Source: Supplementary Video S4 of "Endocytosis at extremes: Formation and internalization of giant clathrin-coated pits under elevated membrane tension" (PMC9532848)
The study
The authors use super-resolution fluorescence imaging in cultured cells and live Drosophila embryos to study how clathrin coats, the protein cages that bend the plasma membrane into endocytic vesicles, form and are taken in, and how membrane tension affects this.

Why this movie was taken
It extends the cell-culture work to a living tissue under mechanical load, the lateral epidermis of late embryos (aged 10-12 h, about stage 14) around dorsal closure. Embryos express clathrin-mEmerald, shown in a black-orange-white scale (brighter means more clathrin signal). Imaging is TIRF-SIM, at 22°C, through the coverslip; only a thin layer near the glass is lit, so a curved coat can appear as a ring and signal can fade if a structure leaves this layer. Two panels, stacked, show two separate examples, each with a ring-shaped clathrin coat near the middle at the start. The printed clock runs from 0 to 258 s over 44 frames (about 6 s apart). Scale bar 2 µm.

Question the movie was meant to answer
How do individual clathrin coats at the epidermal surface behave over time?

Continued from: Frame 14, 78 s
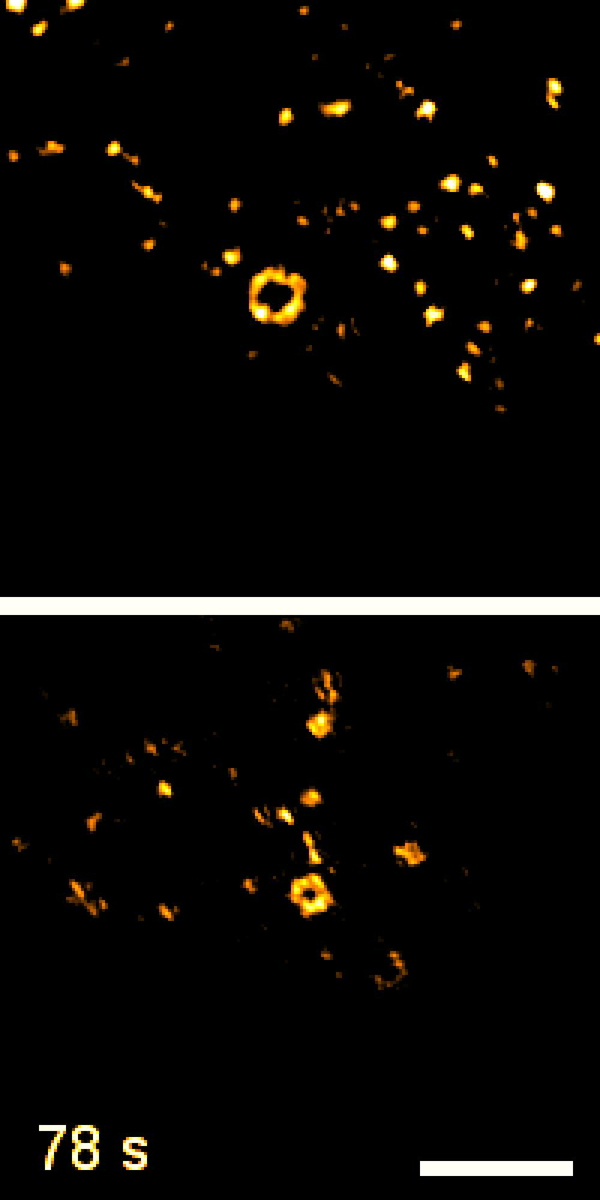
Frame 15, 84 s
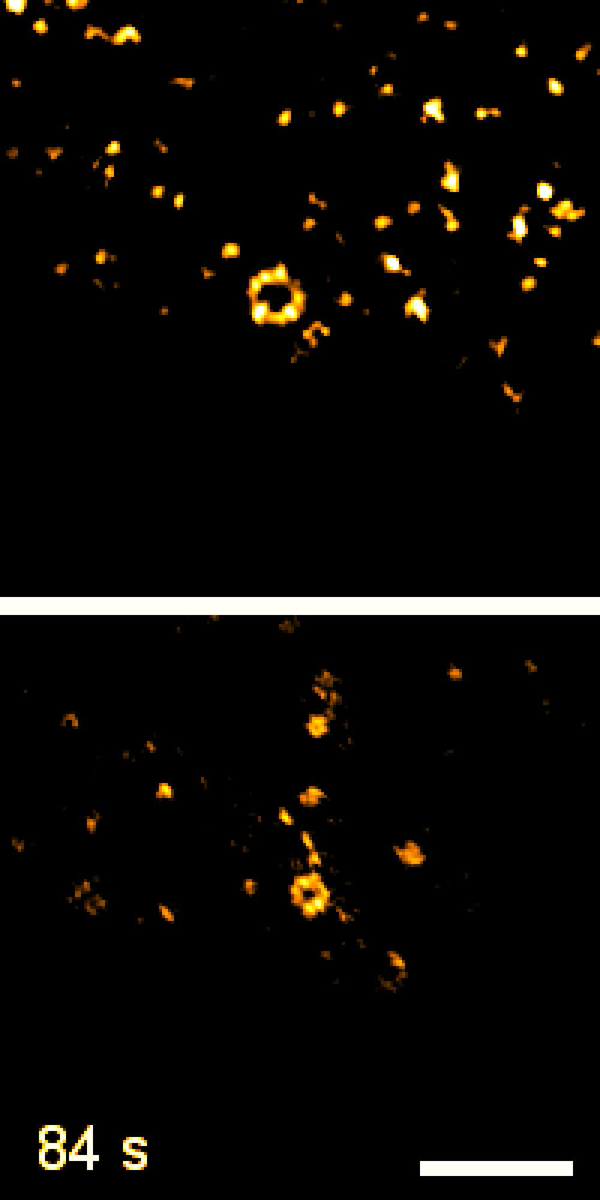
The upper coat keeps its clathrin in a closed ring of unchanged diameter, but the signal has become more beaded. Two compact patches at neighbouring corners and another on the far side stand out, while the flank between them is thinner yet unbroken. The two corner patches were already brighter at 78 s, so this looks like uneven lattice density within one assembly, not new buds. A dim, hook-shaped clathrin structure now lies just outside one corner, where only faint specks were visible before. The rim beside it has lost no obvious segment, so a passing carrier is likelier than a shed piece of coat.

The lower coat also persists at the same width. The elongated punctum beside it is now a thin, broken streak reaching almost to the rim, without clear fusion. The former small ring is a filled, irregular patch, further weakening the curved-coat reading.

Beyond the upper coat, a row of three puncta has gone within 6 s, while other bright ones hold their places; simultaneous loss from one area fits endosomes leaving the lit layer better than independent scissions.

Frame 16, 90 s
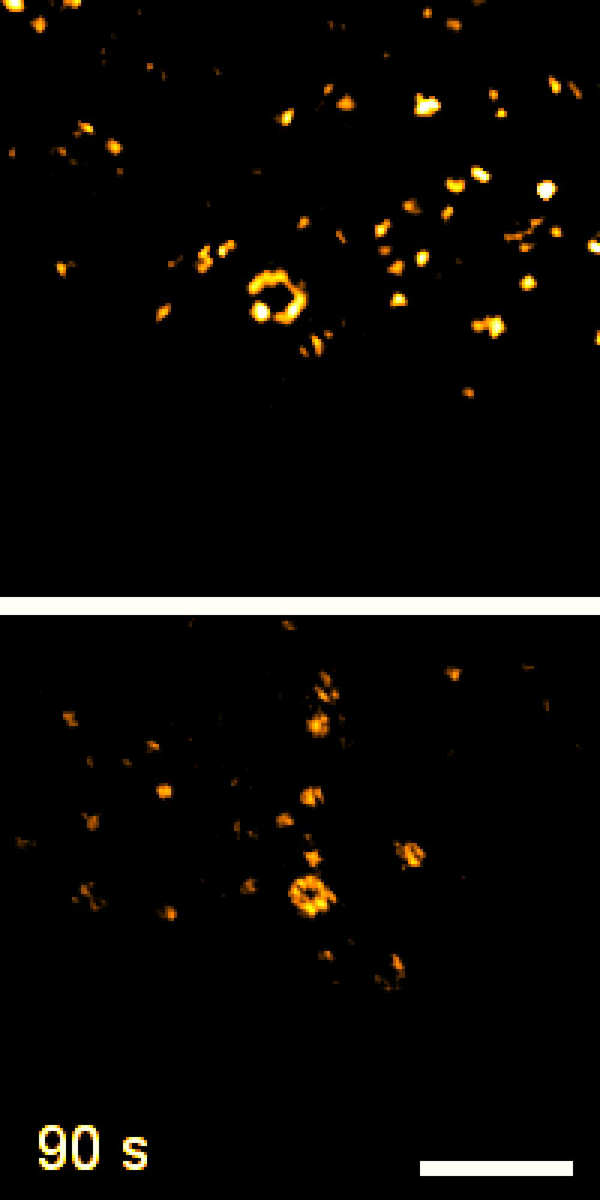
The upper coat has reopened, and one of the two corner patches that brightened over the last two frames now stands out as a bright, round spot about 0.25 µm across. Clathrin has thinned to a gap on both sides of it, leaving the rest of the rim as a C-shaped arc. A pit-sized spot isolated this way is the best candidate yet for a piece of lattice curving into its own bud. It still sits on the coat's original outline, though, and earlier gaps refilled, so local triskelia exchange or tilting remains just as possible; whether it leaves or is reabsorbed will decide. The hook outside the rim has broken into short pieces, more like a passing carrier than shed coat.

The lower coat stays closed, and the streak that nearly touched it has resolved into a separate punctum, so it did not fuse. The small patch to one side shows a dim centre again, partly restoring the curved-coat reading. Beyond the upper coat, a few bright puncta hold while many reshuffle.

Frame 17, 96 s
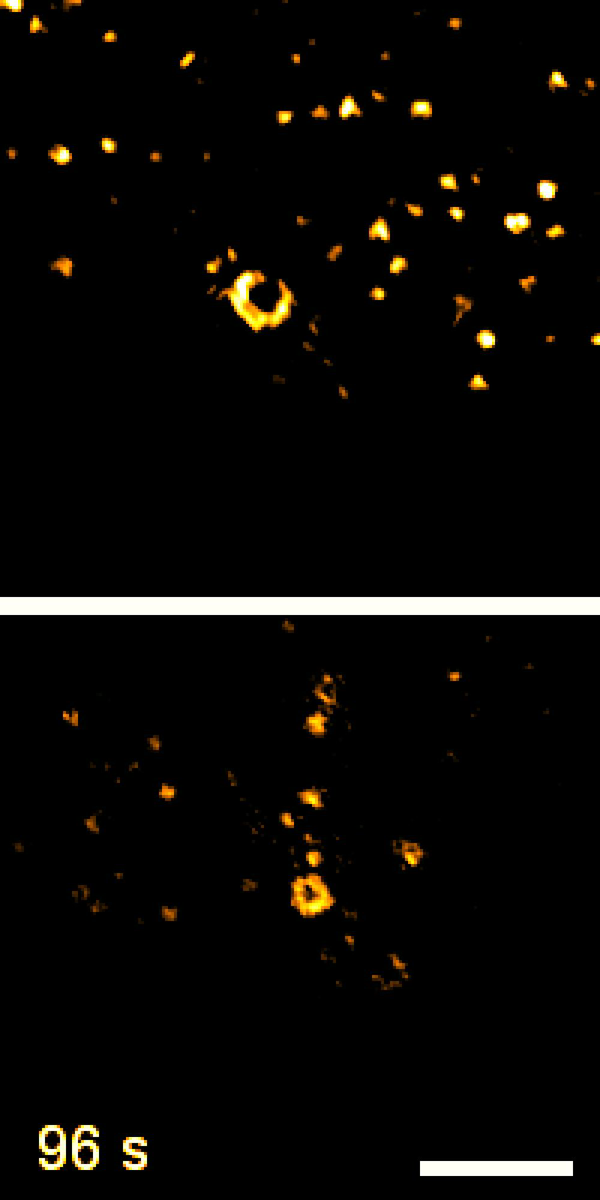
The upper coat has not left a bud behind: the round, pit-sized spot isolated at 90 s no longer stands apart, and thick, continuous clathrin now runs along that side. The spot was most likely reabsorbed, though 6 s is long enough that its departure followed by refilling cannot be excluded. The rim instead opens on the opposite flank, leaving a C-shaped lattice; this opening borders the stretch that was thin or open through the first minute, so an old weak joint has probably given way again.

The whole coat also sits about 0.2 µm toward the former spot's side, at nearly the same diameter, while most puncta nearby and farther away hold their places to within about 0.1 µm. Stage drift alone would not do that. The coat may have slid with a local patch of membrane or cortex, or clathrin may have been gained on one side and lost on the other. One step cannot separate these.

The lower coat stays closed and unmoved, and its neighbouring punctum remains separate. The smaller ring-like coat keeps a dim centre. Many bright puncta beyond the upper coat reshuffle again, as expected of mobile carriers.

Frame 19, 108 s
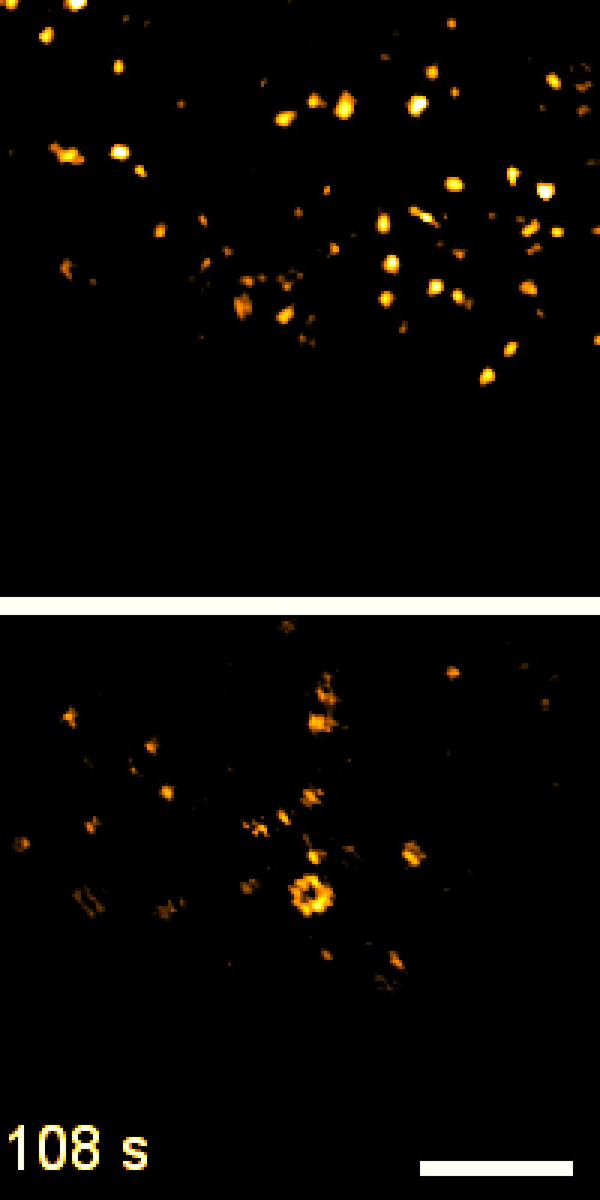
The upper coat has come apart within about 12 s. By 102 s the gap that opened at 96 s has widened and a second one has cut the rim, leaving a C-shaped arc and a shorter piece carrying a bright, pit-sized spot; by 108 s the ring is gone, leaving two compact patches and a few dim specks spaced around its old outline. Clathrin signal at the coat falls by about 60% in this last step while the rest of the field loses about a tenth, so a general loss of focus is unlikely, though one close punctum also dims for that frame. My reading of reversible exchange rather than breakup therefore no longer holds for this coat, and the recurring gaps may have been early weakness.

Most of its clathrin has left the lit layer, but how is open. Hsc70-driven uncoating, or internalisation of pieces or of the whole coat, could each do this. Remnants along the rim favour fragmentation over a single vesicle dropping inward, and the 102 s spot has no equally bright counterpart now, so it could have budded or dissolved.

The lower coat stays closed at the same width, its rim more beaded, its neighbouring punctum still separate.

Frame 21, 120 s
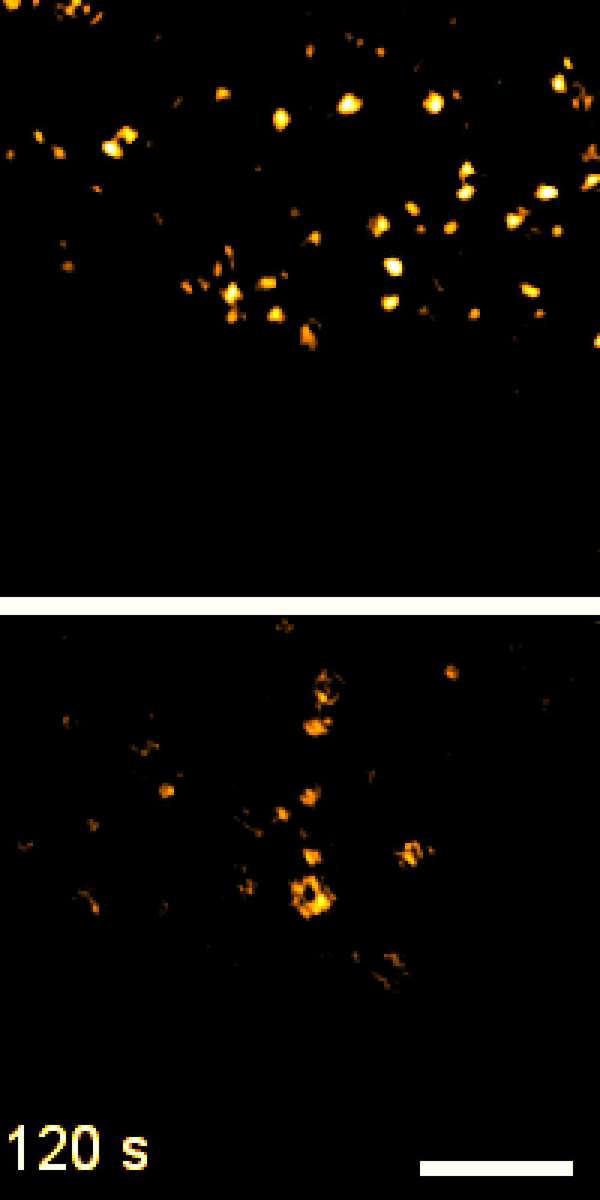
The upper coat's clathrin has partly returned, but as pieces instead of a ring. At 114 s a curved arc with compact spots beside it reappears near the old outline, and by 120 s the arc is gone, leaving at least four spots about 0.2 µm across with gaps between them. The return within 6 s means that some of the loss I described at 108 s was temporary, through tilting out of the lit layer or fast triskelia exchange. The discrete spots still favour fragmentation over whole-coat internalisation. Each may be a lattice remnant able to bud separately, but mobile carriers crowd this area, so some could be unrelated, and no spot has yet been followed from the rim to its disappearance.

The lower coat persists at about the same width, with more clathrin on one flank and the opposite rim thinner by 120 s. The upper coat's rim was similarly uneven long before it broke, so this alone does not predict breakup. The neighbouring punctum stays separate, while the smaller ring-like coat has become ragged again.

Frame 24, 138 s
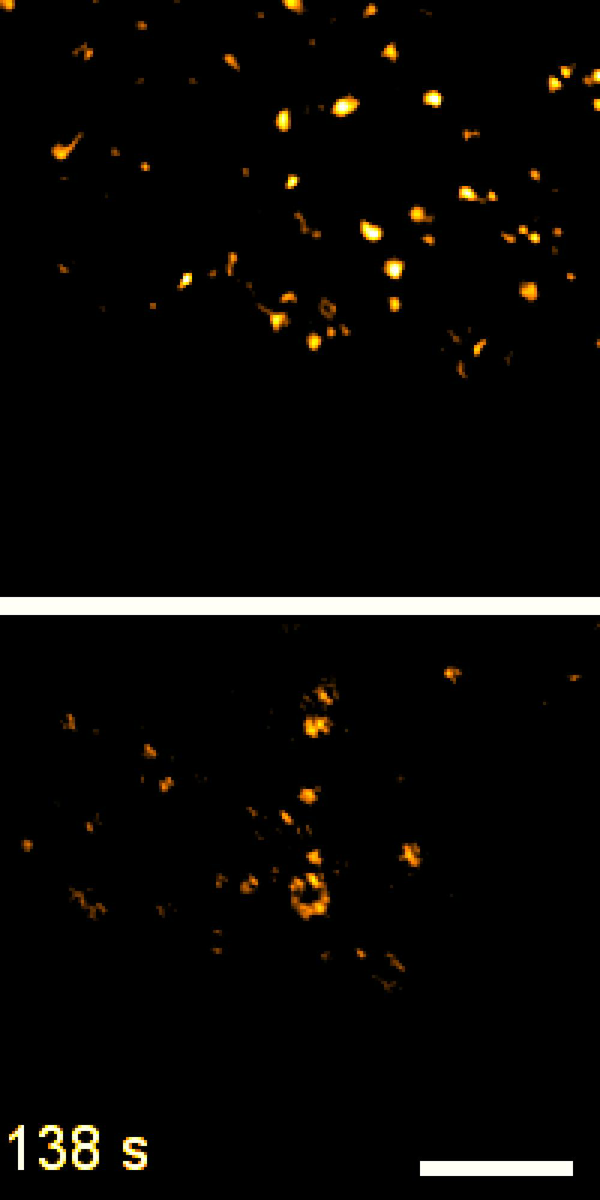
The upper coat does not rebuild its ring, and its pieces now behave differently from one another. Of the spots near its old outline at 120 s, those on one side have faded or dispersed by 132 s, while one on the other side holds its place throughout. An elongated structure about 0.4 µm outside the old rim becomes compact and brighter by 138 s, but clathrin already lay there at 102 s while much of the ring remained, so it is more likely a neighbour than a piece of the coat. Two bright puncta close by persist at every step, so focal loss does not explain the fading. That fits a fragmented lattice in which some pieces uncoat or internalise while another stays anchored. A dim ring about 0.25 µm wide appears only at 138 s, too briefly to call a new curved coat.

The lower coat evens into a thick, closed ring at 126 s, so its thin flank was reversible. It then loses about a third of its signal by 132–138 s, more than the rest of its field, and its clathrin-poor centre widens from about 0.16 to 0.27 µm while the outer width holds. The rim is thus thinning from inside and breaking into beads. Its crown may be rising farther from the glass, or triskelia may be leaving from the centre outward.

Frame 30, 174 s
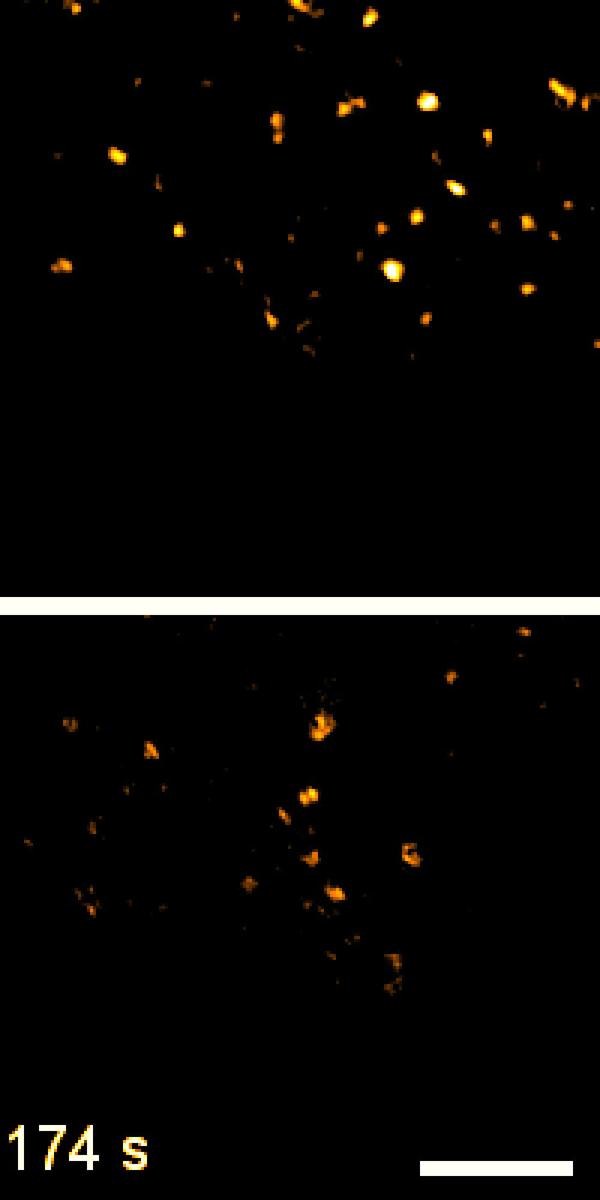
The lower coat now breaks up as well. Its clathrin still forms a beaded ring at 144 s, dims and thins by 150 s with its empty centre widened to about 0.33 µm, and loses its outline at 156 s. A few compact spots remain around the rim at 162–168 s, and by 174 s mainly one pit-sized spot is left near the old rim. From 126 to 168 s this coat loses about 70% of its signal while the rest of its field loses about a quarter, and the separate punctum above and the small ring-like coat to one side persist, so focus or bleaching alone cannot explain it. A dim, looped clathrin structure farther off also fades at 162–174 s, yet the bright punctum touching it stays.

Both large coats thus lose their rings piecemeal after about 100 s or more, which favours fragmentation over whole-coat internalisation. Patches could bud separately or uncoat in place; clathrin alone cannot show scission. The last spot could also be a carrier.

The upper coat's last in-place remnant is seen until 144 s and gone by 150 s, then clathrin returns near that place at 168–174 s. The compact structure outside the old rim flares at 162 s and is gone by 174 s; brightening then loss fits a neighbouring pit internalising or a passing carrier.

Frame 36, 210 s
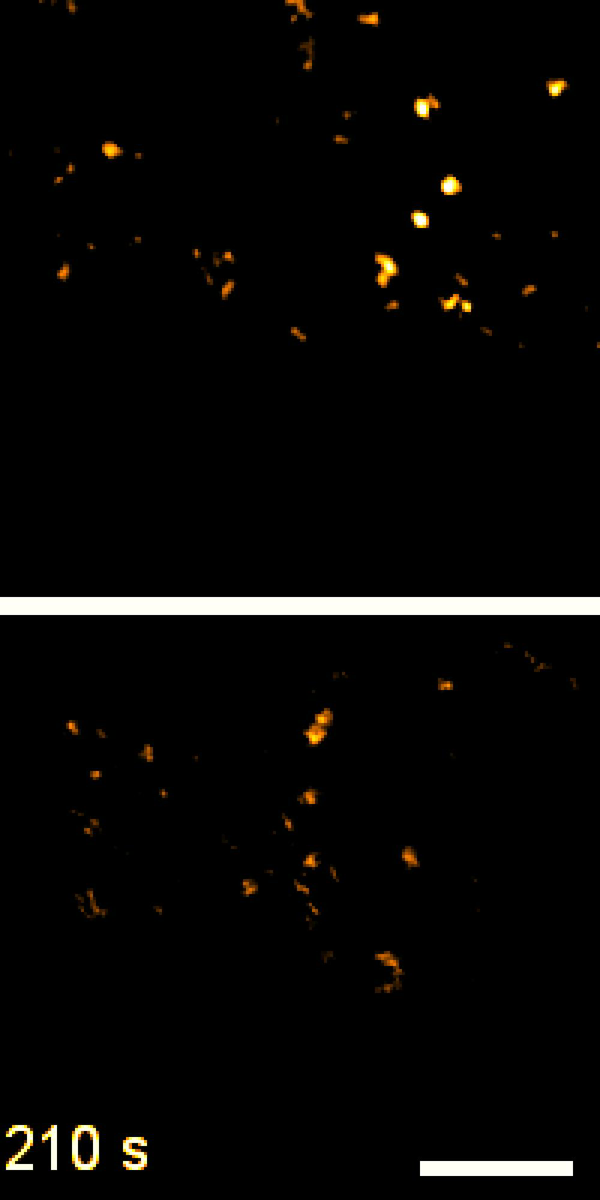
Neither large coat re-forms at its old site, and the lower coat's remaining clathrin dwindles. The spot left on one flank at 174 s is replaced by two spots at 180–186 s; one of these, on the outer edge of a different part of the old rim, dominates at 192 s, keeps its place at 198 s, dims by 204 s and is gone by 210 s, when only thin, faint fragments remain. Neighbouring puncta persist, so focal loss is unlikely. Staying put for more than 20 s makes this spot more like an anchored patch or small pit than a carrier, but its place was almost empty at 162–174 s, so it may be new assembly rather than a remnant; it could have budded or uncoated in place.

Clathrin at the upper coat's last remnant site flares briefly at 180 s, then is gone by 186 s. A beaded cluster about 0.6 µm across gathers off to one side from 192 s, perhaps a new patchy assembly, clustered carriers or relocated pieces.

Long-lived compact coats can also change shape: a bright punctum beside the old upper coat resolves into several spots at 192 s, compacts, dims, and becomes a bright crescent by 210 s. Below the former lower coat, a C-shaped coat that began as two dim patches and has been an arc since about 70 s nearly doubles its signal from 174 to 210 s although the field as a whole is not brightening, so it is probably gaining clathrin.

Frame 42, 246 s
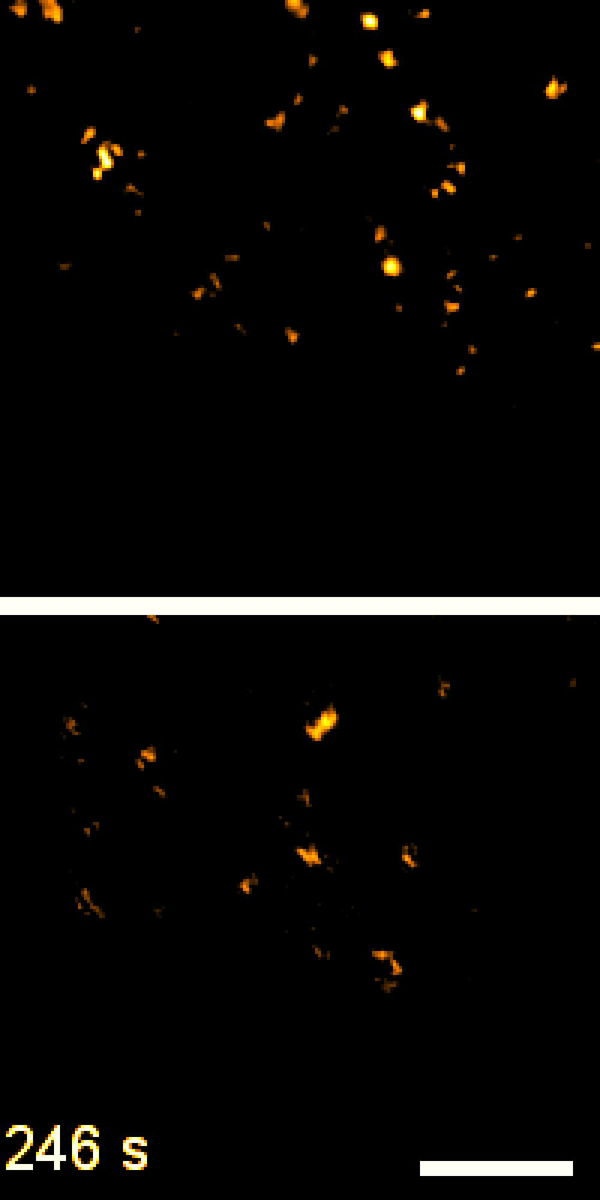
No lasting ring re-forms at either former site. By the lower one, the last fragments fade, while the punctum above it persists and brightens. The C-shaped coat farther below holds its place for the full 36 s, about 0.5 µm long, with denser clathrin along part of its arc by 246 s. Such persistence makes it an anchored, patchy lattice rather than a carrier, though it has not closed into a ring.

Near the upper site, the crescent becomes a compact spot within 6 s and stays bright. Two other long-lived puncta weaken gradually: one dims from 228 s, while the other breaks into pieces at 234–240 s. Their different timing beside a stable spot argues against a focus change and fits separate uncoating or internalisation, though scission itself is not visible.

The beaded cluster I flagged as a possible new assembly remains scattered and never consolidates, so shifting carriers or loose remnants are likelier. Another patch brightens, stretches and breaks up within 30 s, probably clustered mobile carriers.

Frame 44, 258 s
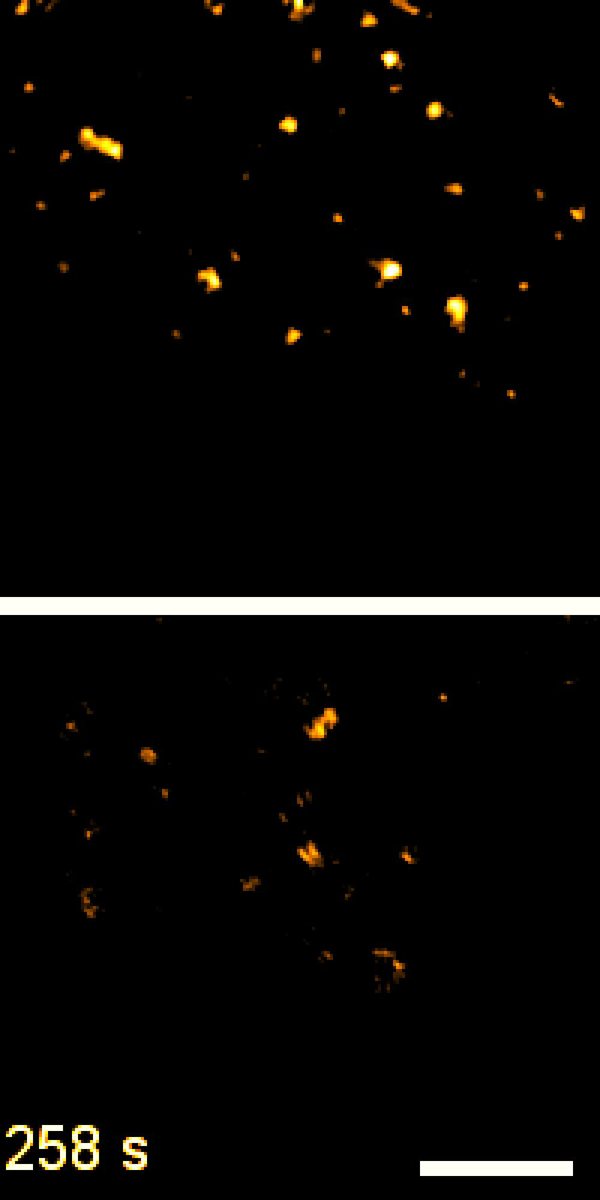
Clathrin keeps turning over at small sites, and neither large ring returns by the end. By the lower former site, the punctum above it holds. The C-shaped coat farther below extends into a thin arc at 252 s, then fades and fragments by 258 s while nearby puncta persist. This may be local triskelia loss or part of the lattice tilting out of the lit layer; one step does not establish disassembly.

Near the upper former site, the stable bright spot persists. Two dim specks off to one side are replaced within 6 s by one hook-shaped patch about 0.3 µm across, so I was too firm that scattered clathrin here never consolidates. Carriers clustering or arriving is likelier than new pit assembly. Another patch brightens over both steps, compatible with recruitment or an approaching carrier.

Overall, the upper coat held its ring for nearly 100 s and the lower for about 140 s, both being present from the start, then lost them piecemeal. Fragmentation fits best, but clathrin alone shows neither scission nor a role for tension.

